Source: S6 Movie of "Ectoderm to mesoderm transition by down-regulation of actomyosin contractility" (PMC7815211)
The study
The authors dissect tissues from early Xenopus gastrulae, dissociate them into single cells or keep them as explants, place them on fibronectin, and test how regulators of the Rho-Rock-myosin pathway affect cell shape, adhesion and movement.

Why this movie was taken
It is part of the gain-of-function tests on single cells. Dissociated ectoderm cells were made to express one of two known RhoA antagonists by mRNA injection into the embryo: Rnd1, a small GTPase (250 pg mRNA), or Shirin, a RhoGAP (75 pg). Four panels, labelled: top two, Ecto + Rnd1; bottom two, Ecto + Shirin. Bright field, 10x objective, no fluorescent marker shown. One frame every 2.5 min; the printed clock (h:min:s) runs from 00:00:00 to 02:57:30. By the general protocol, cells had been left to adhere for 45 to 60 min before imaging. No scale bar. No untreated control is shown.

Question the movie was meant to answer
What do single ectoderm cells expressing Rnd1 or Shirin do over time on fibronectin, in shape, surface activity and position, and do the two conditions differ?

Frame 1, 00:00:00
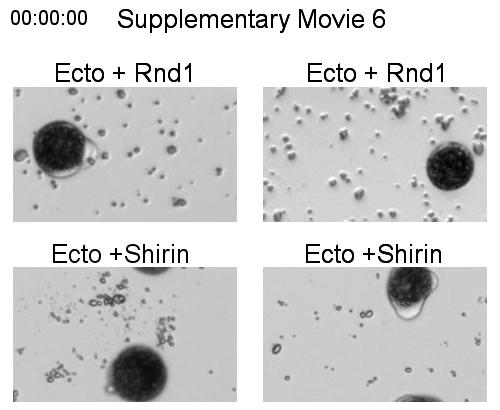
These are single ectoderm cells from the early Xenopus gastrula, packed with yolk platelets that make the cell body nearly opaque. Beneath the membrane lies an actin-myosin cortex; RhoA, acting through Rock, drives myosin II to tense it. In general, cortical tension rounds a cell up and pressurises its cytoplasm, so fluid can push out a bleb where the membrane detaches or the cortex weakens; a bleb is normally retracted once a contractile cortex re-forms beneath it. Rnd1 and Shirin both oppose RhoA, so the experiment asks whether lowering its activity lets these cells spread, changes their surface activity, or sets them moving on fibronectin.

At the start, after probably about an hour of settling, the cell bodies remain round and none is broadly spread. One Rnd1 cell carries a wide, yolk-free bulge along one flank, while the other is almost smooth. One Shirin cell has only a small bleb, and the other has a large clear lobe plus a smaller one. The clear lobes show that cytoplasm has entered while yolk stays behind, as in blebs, though a single frame cannot show whether they are growing, retracting or travelling. Both conditions include a quiet and a protruding cell, so no difference is apparent yet. The scattered granules are probably yolk from broken cells.

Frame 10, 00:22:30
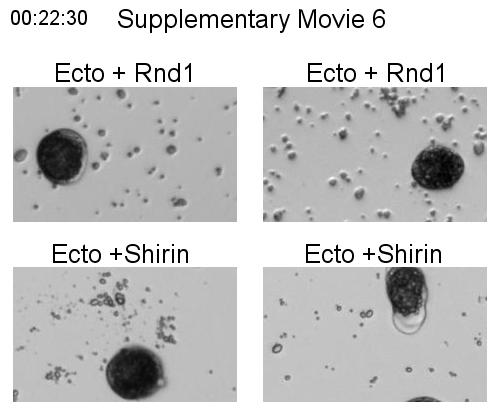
The cells keep blebbing, and the protruding site keeps changing. In the active Rnd1 cell, the clear lobe appears in turn at different parts of the circumference, including opposite sides of the cell. In the active Shirin cell it switches flanks within 2.5 min, and the yolk-filled body stretches along the lobe's axis by the end. The quieter Shirin cell also forms small blebs at changing sites. Dissociated amphibian embryonic cells are known for "circus movements", blebs that travel around the periphery, but this sampling cannot separate a travelling bleb from retraction and a new one elsewhere.

Cytoplasmic pressure evidently persists despite RhoA antagonism, so some cortical contractility probably remains. The second contour inside the Shirin lobe may be cortex re-forming, or the old cortex beneath a newer bleb.

The smooth Rnd1 cell stays round until about 20 min, then becomes ovoid and shifts by roughly a quarter of its diameter, perhaps a first sign of polarisation. No cell has spread or clearly migrated, and the conditions still overlap.

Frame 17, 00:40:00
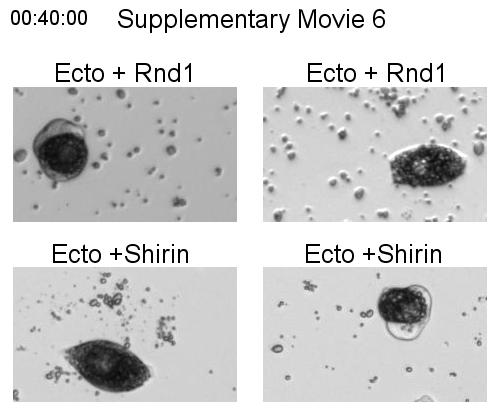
In each condition one cell has now stopped behaving as a tense sphere and stretched into a spindle, which strengthens the earlier hint of polarisation in the smooth Rnd1 cell. That cell lengthens at both ends by 25 min; afterwards one end becomes blunt and advances while the other roughly holds or retracts slightly. The quieter Shirin cell follows later, losing its roundness from about 27 min, becoming pointed at both ends by 35 min, and shifting by about half a cell diameter. A paler centre appears in both, probably the nucleus showing through a thinner yolk layer. Lower RhoA activity probably relaxes the cortex enough for adhesions to fibronectin to hold the cell stretched. The Shirin cell's small blebs subside as it stretches, and so does the thin clear rim that was the Rnd1 cell's only sign of surface activity.

The other two cells still bleb at changing sites without net migration; the Rnd1 lobe almost disappears at 27 min, then returns larger. Some yolk enters the lobes. The split falls within conditions, not between them, perhaps reflecting differences in mRNA dose or adhesion.

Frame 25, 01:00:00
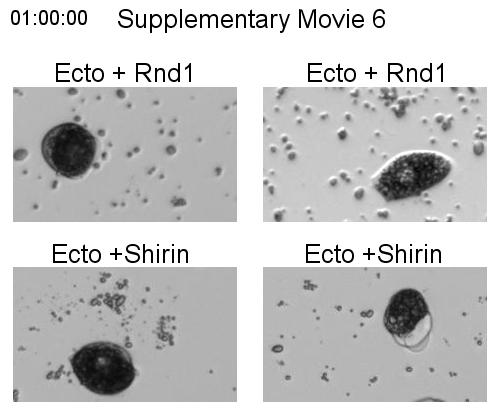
The spread shapes are now diverging: the elongated Rnd1 cell is crawling, while the elongated Shirin cell is pulling back in. The Rnd1 cell's blunt end keeps advancing and, unlike earlier, its opposite end follows by a similar distance, so the whole cell shifts by roughly a quarter of its length and its axis turns. It advances without visible blebs, so traction probably comes from flat protrusions and fibronectin adhesions, with enough residual contractility to release the rear.

The Shirin spindle holds its length until about 50 min, then shortens by about a quarter as both ends retract. Its stretched state is thus reversible; adhesions may be slipping or cortical tension recovering.

The other two cells keep blebbing without clear net migration. Each nearly loses its lobes at least once, Shirin at 50 min and Rnd1 at 60 min. The Shirin cell re-blebs within 2.5 min, and its nested contours suggest successive blebs. With one cell per behaviour, a Rnd1–Shirin difference remains unproven.

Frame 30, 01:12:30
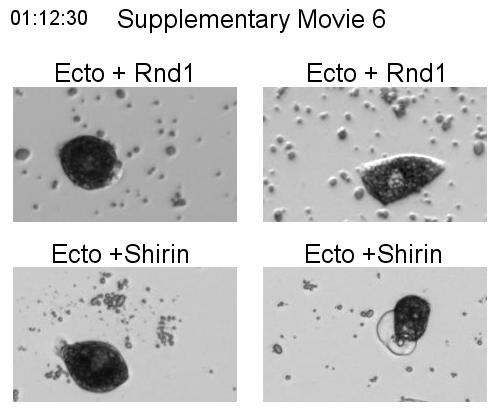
The blebbing Rnd1 cell now starts to change state, so blebbing and spreading look like phases of one cell rather than fixed types. Its lobes still shift site, but after 65 min the body moves steadily one way, by roughly 0.4 of its diameter, and by 72 min its outline turns angular, with a small uneven protrusion near the advancing side. Fibronectin contacts are probably beginning to hold and pull on parts of its margin.

The crawling Rnd1 cell becomes more polarised: one end broadens into a wide front between two corners and advances, while the opposite end tapers and follows more slowly.

The partly retracted Shirin cell stays teardrop-shaped, then between 70 and 72.5 min pushes a short, ragged protrusion from its pointed end as its other end sharpens. Its retraction has thus paused or reversed. The other Shirin cell keeps making large, clear blebs that change flank, briefly on opposite sides at 70 min, with no net travel. Only the two Rnd1 cells clearly translocate here, but the sample is tiny.

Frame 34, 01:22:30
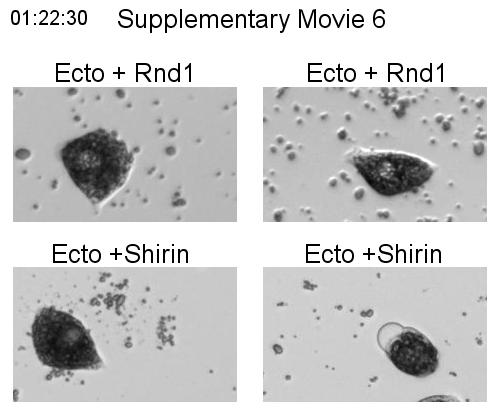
The Rnd1 cell that was blebbing has now completed its switch to spreading, and the longer-spread Shirin cell has begun to crawl. In that Rnd1 cell the lobes disappear as the body flattens into a fan with drawn-out corners. A fine thread at one tip suggests anchorage to fibronectin, and the nucleus probably shows as the pale patch where the yolk thins. Adhesion has probably overcome a weakened cortex.

The Shirin cell's ragged protrusion widens and fills with yolk by 75 min, becoming a broad front. The cell then shifts by over half its width, veering as it goes, while the rear tapers and follows. This removes the apparent Rnd1-only translocation noted at 72 min.

The other Rnd1 cell creeps on as its tail shortens; one front corner rounds off while the other extends. The last Shirin cell is still round and blebbing, yet it too changes position: lobes form mostly on one side from 75 to 80 min, and the whole cell, lobes included, shifts that way by nearly half its diameter by 82 min, when a lobe stands on the opposite side. Yolk flowing into successive blebs could carry the body along, as proposed for bleb-driven movement in other cells (PMC3989058), but rolling or drift of a loosely held cell is also possible.

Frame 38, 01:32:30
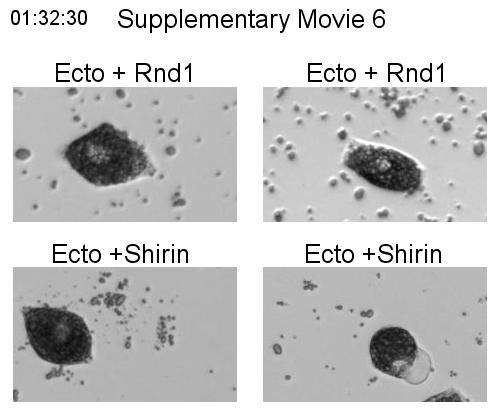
The spread cells are now remodelling which parts of their margin hold the substrate. The recently spread Rnd1 cell loses its thread-tipped corner by 85 min, then extends a ragged, yolk-containing protrusion along another flank that narrows to a point by 92 min, lengthening the cell into a diamond. It has probably released one fibronectin contact and pulled on new ones. The other Rnd1 cell loses a pointed end and turns blunt and sausage-shaped, with little net displacement.

The spread Shirin cell stops tapering and broadens into a four-cornered shape by 85 min, with straight edges between its corners, as if held at several contacts at once. By 92 min it gives up two of these corners and stretches one front corner to a sharp point, while its former rear tip has drawn in. It creeps only a small fraction of its width. Releasing some contacts while extending another suggests residual contractility.

The last Shirin cell still blebs, its clear lobe passing mostly one way around the periphery, with an apparent backstep at 87 min. This favours circus movement, though 2.5-min sampling cannot prove it. The yolky body shifts away from the lobe as the whole cell stays nearly in place, so this is internal redistribution more than migration.

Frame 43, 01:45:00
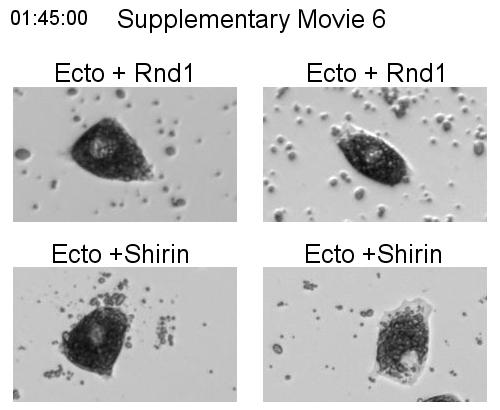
The last round Shirin cell has finally switched from blebbing to spreading, so all four cells, in both conditions, have now spread, one of the Rnd1 cells from an almost smooth state. Its clear lobe moves on round the periphery until 97 min, when a thin sheet with a ragged edge opens along the flank the lobe had left. At 100 min the body stretches between the lobe at one end and the sheet at the other. Instead of retracting, the lobe flattens into a second ragged margin that yolk enters, and by 105 min the cell is flat and angular, with a clear nuclear patch. Fibronectin contacts probably held these margins before a weakened cortex could pull them back.

The other Shirin cell opens a broad front between two corners, loses its pointed rear and moves by about two-thirds of its width, its fastest clear crawl recently. One Rnd1 cell resumes slow crawling: a clear, uneven protrusion grows at one end while the other draws in. The remaining Rnd1 cell reshapes from diamond to triangle around a persistent pointed corner, with little displacement, probably still anchored there. Timing varies between cells, but no consistent Rnd1–Shirin difference appears.

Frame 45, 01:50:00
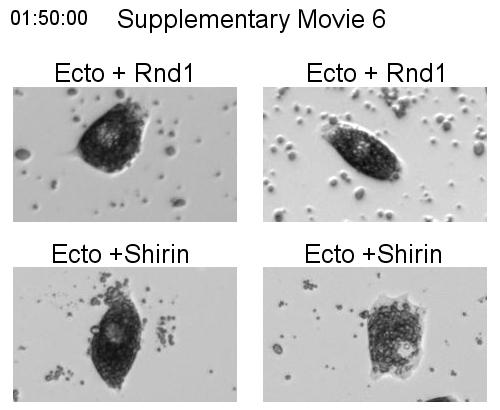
The spread cells keep swapping which contacts hold them. The Rnd1 cell with the persistent pointed corner loses that point within 2.5 min, so the anchorage I suggested was temporary. It becomes compact, then pushes a ragged, yolk-containing protrusion from another side by 110 min. The body shifts toward it, leaving a thin thread behind on the opposite flank, probably a retraction fibre still stuck to fibronectin.

The crawling Shirin cell also releases a corner. Its wide shape collapses into a spindle that extends a pale tip at one end, while its nucleus and body move sideways by roughly a quarter of the former cell width. Such quick release and reshaping suggests that some contractility remains.

The elongated Rnd1 cell creeps on steadily, its clear front advancing as its rear draws in. The newly spread Shirin cell stays flat and bleb-free: thin, scalloped margins stand at opposite ends with little net displacement, probably because protrusions pulling in opposing directions leave it unpolarised.

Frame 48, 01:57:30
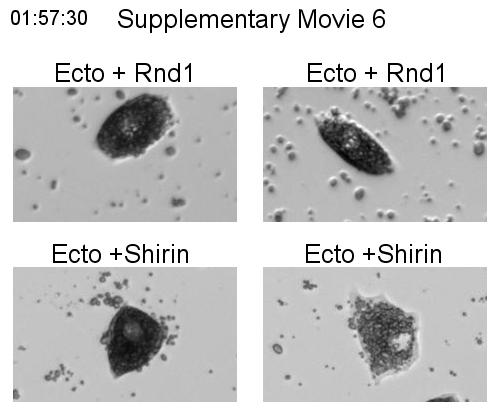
Adhesion and crawling now work together in three of the cells. The Rnd1 cell that had left a thread behind moves its body into its ragged protrusion by nearly a third of its length. The protrusion narrows as yolk fills it, and the thread shortens and is gone by 117 min, so the rear contact has probably detached and the cell relaxes into a smooth oval. The other Rnd1 cell keeps creeping the same way, its rear following its uneven front, which makes its migration the more persistent.

The spindle-shaped Shirin cell instead crawls side-on. Both tips draw in while one flank bulges into a corner, and the body shifts by about a third of its width. Granules near the withdrawn tip stay behind, while others on its flank travel with it.

The last Shirin cell remains flat, with individual yolk platelets visible. It extends one corner while the opposite flank draws in, leaving concave edges between pointed corners, probably margin under tension between fibronectin contacts. It shifts only slightly. None has gone back to blebbing.

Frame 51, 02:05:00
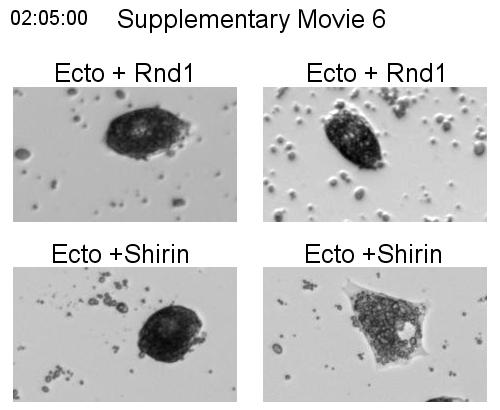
The two Shirin cells now show opposite balances of adhesion and tension. The crawling one loses both pointed corners by 120 min and rounds up, yet travels by about two-thirds of its diameter, faster than when it was spread. Its nuclear patch dims, probably because the body thickens and yolk again covers the nucleus. No large bleb appears, so this is not a return to the earlier blebbing; it probably keeps a smaller contact area, with enough contractility to free its rear. Granules trailing behind it are left, while others gather along its leading side in a ragged strand.

The other Shirin cell stays in place and draws out clear corners in several directions, with smoother concave edges between them. Its margin is probably taut between fibronectin contacts, whose opposing pulls would explain why spreading brings little migration.

One Rnd1 cell keeps its oval shape until 122 min, then elongates into a clear, uneven front as its rear follows. The other shortens and broadens as its tail draws in faster than its front advances, turning its axis.

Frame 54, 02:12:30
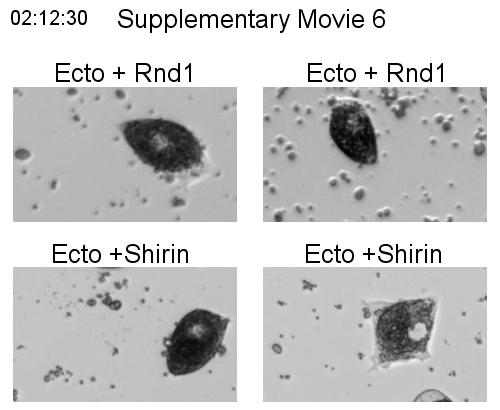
The spread Shirin cell that was held between several corners now loses that balance and contracts toward one side. Its longest corner shortens by 130 min, then the yolky body pulls in to a compact, darker square, leaving thin, clear, ragged margins behind at the trailing corners. The opposite edge advances slightly and the nucleus shifts by about a fifth of the cell width. Probably the contacts on one side yielded to tension in the cell, which supports the idea that opposing pulls had been holding it in place.

The other Shirin cell's rounding was brief: it lengthens again, grows a sharp corner on its leading side, and its nuclear patch reappears as it travels by roughly 0.4 of its width. Granules ride along on both flanks, probably stuck to its surface.

One Rnd1 cell moves by about a quarter of its length, turning as a thin, clear sheet spreads from its front while its rear tapers. The other creeps slowly, mainly drawing in its rear. All four remain free of large blebs, and both conditions still include a faster and a slower cell.

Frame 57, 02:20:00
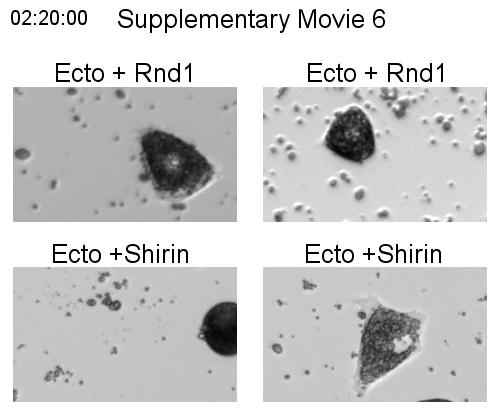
The crawling Shirin cell now trades its corners for a tense sphere, showing that the spread state can still be lost. Its points withdraw by 135 min, and by 137 min it is nearly circular and its nuclear patch is fading. It keeps moving the same way until it is partly out of view, with granules still on its trailing side. Cortical tension has probably recovered as adhesion fell; mitotic rounding is another possibility, and loosely held drift could contribute to its travel.

The other Shirin cell reverses its recent contraction: it draws out a long, clear corner on the formerly trailing side, which yolk fills, and its nucleus shifts that way. New contacts have probably re-formed there, so its earlier displacement was not lasting migration.

One Rnd1 cell moves into its thin front sheet by about a quarter of its length as its rear draws in. The other stalls, its front pulling back as it broadens. Behaviour still varies within each condition.

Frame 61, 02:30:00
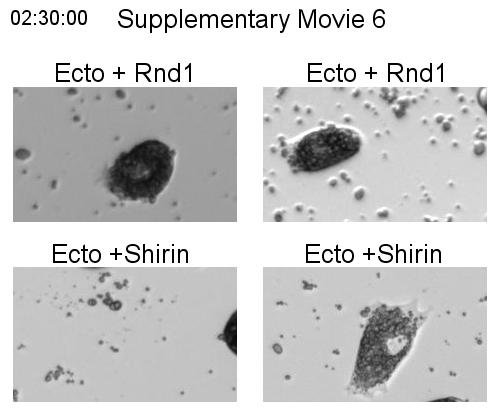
The Rnd1 cell that was moving into a thin sheet now reverses polarity. Its pointed front pulls in by 145 min as the sheet collapses into a smooth edge, while ragged margin appears on the opposite side. The body then follows this new front, shifting by about half its width by 150 min, with granules still stuck to the former leading edge. Contacts at the old front have probably released as new ones took hold behind it, so its front–rear axis is changeable and contractility sufficient to detach an edge remains.

The stalled Rnd1 cell resumes crawling: it pushes out a corner by 142 min, lengthens along it, and the rear follows until its uneven front meets loose granules.

The spread Shirin cell mainly exchanges contacts, losing one clear corner, drawing out another and broadening its pointed end; its nucleus shifts by about a quarter of the cell width by 142 min, then nearly holds. The rounded Shirin cell stops between 142 and 147 min and its visible trailing side tapers to a point, with a granule stuck there, before it moves on out of view. Its rounding was therefore not complete detachment: the rear was probably still held, which argues against simple drift.

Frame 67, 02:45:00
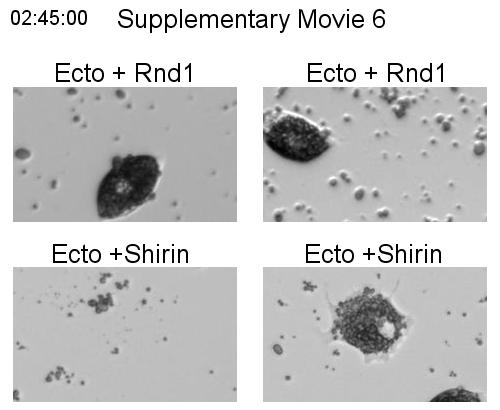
The long-spread Shirin cell now loses its elongated shape, with release much faster than stretching. It lengthens until 157 min, broadens on one flank at 160 min as that margin turns ragged, and then its long tail shortens and pulls in by 165 min. The cell becomes a compact polygon and its nucleus moves away from the lost tail by about a third of a cell width. Tail contacts have probably yielded to residual tension. Ragged clear margins persist, so it remains attached; its new fine threads could be retraction fibres or slender protrusions.

Both Rnd1 cells keep crawling. The one that reversed polarity stretches along its new axis, then turns, its nucleus shifting by over a third of its length as granules ride along. The other advances similarly, its rear tapering, until its front leaves view.

The rounded Shirin cell has left view. A neighbouring Shirin cell shows a clear lobe at 157 min, later replaced by yolky body, so blebbing probably continues in some cells.

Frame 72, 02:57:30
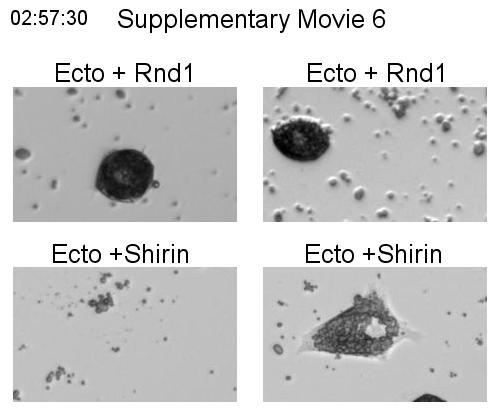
The two Rnd1 cells now lose their stretched, crawling shapes while the remaining Shirin cell, which contracted without rounding, spreads again. The Rnd1 cell that had turned draws in both ends within 5 min and is nearly circular by 175 min, when its nuclear patch fades as the body probably thickens. Fine threads and thin margin persist, and no large bleb appears, so it is probably still weakly attached. The other Rnd1 cell pulls its front back into view while its rear holds: a stall, with adhesion probably yielding at the front.

The Shirin polygon pushes out a clear sheet by 167 min, which yolk fills as the cell becomes a triangle; its nucleus shifts that way by about a fifth of a cell width. A neighbour shows another clear lobe at 172 min, supporting continued blebbing.

Overall, both conditions show blebbing, spreading and intermittent crawling, and each has one cell that rounded again, with no consistent difference. Without controls, neither antagonist's effect can be measured here.

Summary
A yolky ectoderm cell's behaviour depends on the balance between cortical tension, which rounds it and drives blebs, and fibronectin adhesion, which flattens it and gives traction. Rnd1 and Shirin oppose RhoA, so they should shift this balance toward adhesion. At 0 min all four cells were round, with clear lobes on some. One cell per condition stretched by about 40 min, while the others kept blebbing. The blebbing Rnd1 cell spread by about 82 min and the last Shirin cell by 105 min; the latter had already shifted by nearly half its diameter between 72 and 82 min while still round and blebbing. Lobes gave way to thin, ragged margins, and the nucleus probably showed through thinned yolk. Three cells crawled intermittently, changing fronts and releasing rears, which suggests residual contractility. The fourth, a Shirin cell, spread most but mainly exchanged corners; it contracted at times but never rounded again. The crawling Shirin cell rounded by 137 min, regained a pointed rear at 145 min and left view. One Rnd1 cell reversed polarity by 150 min and was nearly circular by 175 min.

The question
The movie answers partly. It clearly shows cells of both conditions moving from round or blebbing (0 min) to spread, angular shapes (72 and 110 min), with large blebs subsiding and slow, intermittent crawling. Positions at 0, 110 and 177 min show real displacement of both Rnd1 cells; the Shirin crawler's late travel may include some drift, although its tapered rear argues that it was still held. The conditions do not differ consistently: each contains an early and a late spreader. The flattest, most scalloped cell is a Shirin cell (132 and 177 min), but one cell cannot establish a difference. This movie has no untreated cells. In the same paper's control movie (S5), four single ectoderm cells and a cluster stayed round and lobed for 72 min, and the single cells kept within about a quarter of a diameter of where they began; here two of four cells had spread by 40 min and a third was starting at 72 min. That fits an effect of both antagonists, but the cells are few and the control was filmed separately and for less time.

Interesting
1. Blebbing seems to hand over to adhesive margins. In the last Shirin cell a thin sheet opened at 97 min on the flank a lobe had just left, and the remaining lobe flattened into a ragged margin between 100 and 105 min. Blebs may seed spreading; moderately sure of the sequence, unsure of the mechanism. Test: image membrane, F-actin and paxillin every few seconds, with TIRF for contact, and block Arp2/3.

2. The most spread cell moved without getting far. From 110 to 157 min it ended only about a third of its width from its start, against about one width or more for each Rnd1 cell, and nearly two widths for the Shirin crawler by 137 min. Yet its centre wandered about as far in total as the slower Rnd1 cell's, so it lacked persistence more than motion. Opposing contacts may cancel traction; this is tentative, from four cells. Test: traction-force microscopy across fibronectin densities and mRNA doses, relating spread area to speed and persistence.

3. Two cells rounded after crawling, without large blebs, as their nuclear patches faded (137 and 175 min). This could be tension recovery, loss of adhesion or mitotic entry; I cannot choose, and no division was seen. The Shirin cell's pointed rear soon afterwards (145 min) makes mitosis less likely for it. Test: label histone and myosin II, follow cells longer, and block mitotic entry or Rock.

